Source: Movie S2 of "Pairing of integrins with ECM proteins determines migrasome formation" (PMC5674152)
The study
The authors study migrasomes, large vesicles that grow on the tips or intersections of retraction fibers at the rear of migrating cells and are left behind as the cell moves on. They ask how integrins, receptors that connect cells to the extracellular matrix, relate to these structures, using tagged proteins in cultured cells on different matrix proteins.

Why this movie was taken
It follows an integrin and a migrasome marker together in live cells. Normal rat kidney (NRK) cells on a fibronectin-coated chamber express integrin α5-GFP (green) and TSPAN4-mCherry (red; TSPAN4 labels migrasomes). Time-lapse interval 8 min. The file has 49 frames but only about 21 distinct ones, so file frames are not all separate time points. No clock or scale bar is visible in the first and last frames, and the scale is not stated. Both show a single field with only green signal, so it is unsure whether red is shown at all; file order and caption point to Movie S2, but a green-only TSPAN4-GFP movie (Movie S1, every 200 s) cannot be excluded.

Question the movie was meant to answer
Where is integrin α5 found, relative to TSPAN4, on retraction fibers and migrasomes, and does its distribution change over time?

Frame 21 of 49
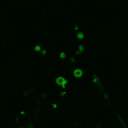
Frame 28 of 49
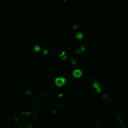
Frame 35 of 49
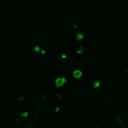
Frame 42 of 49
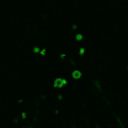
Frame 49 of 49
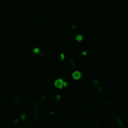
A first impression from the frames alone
One large migrasome loses its smooth round outline while its neighbour stays circular. Seen: this migrasome is round in frames 1-18. Two bright rim spots appear in frame 24. It then shows corners or points that change place: upper side in 33, lower side in 35 and 42, a teardrop point at the bottom in 46, toward the top in 47, lower again in 49. The intact neighbour, imaged in the same frames, stays circular. Inference: the notes prefer folded fiber membrane, but the whole outline sometimes looks pulled or floppy. The vesicle membrane may therefore have lost tension, through leakage, volume loss or gain of excess membrane from the recoiled fiber. Alternatives are a second flexible tube wandering on the surface, or budding. Change in only one of two matched migrasomes gives an internal control. It could be an early stage of migrasome deterioration or of fiber resorption.

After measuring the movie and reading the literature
Bumps move over one round cell vesicle
After the thread joining two left-behind cell vesicles snaps, the one that keeps the loose thread shows small bumps that change place around its edge, and in most frames these look like extra membrane lying on a nearly unchanged ring rather than a vesicle going limp.

Two large migrasomes begin joined by a retraction fiber. The fiber breaks between frames 9 and 11; A keeps the loose remnant and B is left clean. The reader saw A lose its round outline while B stayed round, and proposed loss of membrane tension.

Two tests went against my own account. If the remnant folding back over A made the bumps, they should be strongest when its reach is short; there is no such relation (rho -0.20, p 0.44). And a deformable rim with added spots fits better than a circular ring with spots in 2 of 11 late images, 45 and 49. Direct tests, z-stacks and a leak dye, cannot be run.

Seen: the outline change is real in this pair. From frame 25 on, 7 of 11 distinct images of A exceed 0.30 px of contour spread on the side away from the remnant, against 0 of 17 images of B after it lost its fibers. The bumps change place and come and go. They start at 25, not 24.

Seen: most images keep a circular ring. It is the best of six models, with three extra spots, in 9 of 11 late images, and the method separated simulated cases at matched noise. The rim peak moves outward at the bump in 8 of 8 images tested, but in 7 of 8 by less than simulated deformed rims give; frame 45 is the exception, and frame 35 has a weaker rim. Ring scale strays up to 1.09 and two amplitudes fall below the earlier range, so small deformation is not excluded on a ring of 2.7 px radius.

The one migrasome in the sister movie that fails becomes oval, loses about half its signal and collapses. A shows neither dimming nor collapse by the last frame. Early deterioration is therefore unsupported, though the movie may be too short.

Untested: what the far spots are. The attached remnant is long enough, but a separate stub looks the same. My best reading is extra membrane on a nearly round vesicle, 0.75, of which the remnant itself 0.5.

The source paper, Figure 1, Figures S1-S2 and the S3-S4 legends do not show this. The nearest opened paper is the source itself, which reports swaying and breaking fibers. What is left as new is a small description of one vesicle.

For users of these files: the two movies are probably swapped, so this green signal is probably TSPAN4, not integrin.

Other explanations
1. A separate stub or mobile fragment attached on the far side (0.25). For: no link to the remnant seen; bumpiness does not follow remnant reach; mobile fragments lie elsewhere in the field. It is the same image as a folded remnant at this resolution.
2. The vesicle itself deforms reversibly, e.g. by gaining area from the recoiled fiber (0.17). For: frame 45 on both tests, 49 on the mixed model, the weaker rim in 35, scale up to 1.09. Against: 9 of 11 images prefer a circular ring plus spots; 7 of 8 peak shifts are too small for the deformations simulated; far side smooth in 37. Slight deformation is below resolution.
3. Leakage, volume loss or early deterioration (0.05). Against: no shrinkage and no lasting dimming of A. In 1 migrasome of the other movie that does fail, axes go from 17.4/16.7 to 20.7/15.2 px (file frames 34-39), integrated green falls from 18,314 (49) to 9,409 (68), and a 32-px spot is left at 77. One example only, other channel setup and perhaps other timing, and the main movie may end before failure.
4. Noise, compression or focus (0.03). Against: B, same images, 0 of 17 bumpy. B is a single control.
Persistent budding at one site is not seen; the bumps change place.

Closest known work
Nearest opened: PMC5674152 (source; opened): swaying fibers, fiber break, detached stationary migrasomes. Same objects; left as new is only the description of bumps moving round 1 migrasome after its fiber broke.
- PMC11473597 (opened, passages): review; detached migrasomes may rupture or leak, broken fibers give retractosomes (50-250 nm beads). No fiber remnant on a migrasome in the passages read.
- PMC9023195 (opened, passages): review; rupture after release, no rim bumps in the passages read.
- PMC11900186 (opened, passages): tension drives bulging at fiber junctions; formation, not fiber breakage.
- PMC9950420 (opened, passages): swellings stabilised by TSPAN4, some shrink back; formation.
- PMC8564416 (opened, passages): plasma-membrane vesicles with dynamically fluctuating nanotubes that store area; tubes are inside, not migrasomes.
- PMC9525614 (retractosomes): tried, not available.

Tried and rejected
- Repeated frames collapsed to 21 images. Shared drift and clipping checked.
- Reach test of the folding remnant: no relation; lowered its probability and withdrew the claim that A is smooth because the remnant stands away in 23/24.
- Template residuals: only positive spots, but the fit penalises deficits, so not used as evidence for the ring.
- Model comparison: first without, then with a mixed model and matched noise. The spots can mimic local rim changes, and rim brightness was held uniform.
- Membrane transfer by intensity: A-region totals 6,800-8,400 from frame 25 on, no clear trend, no test.
- Earlier wording that ring size and brightness stay in their earlier range is narrowed: 4 of 11 scales and several amplitudes fall slightly outside.
- Two smaller migrasomes in this field were too small for contour tracing and were not counted.

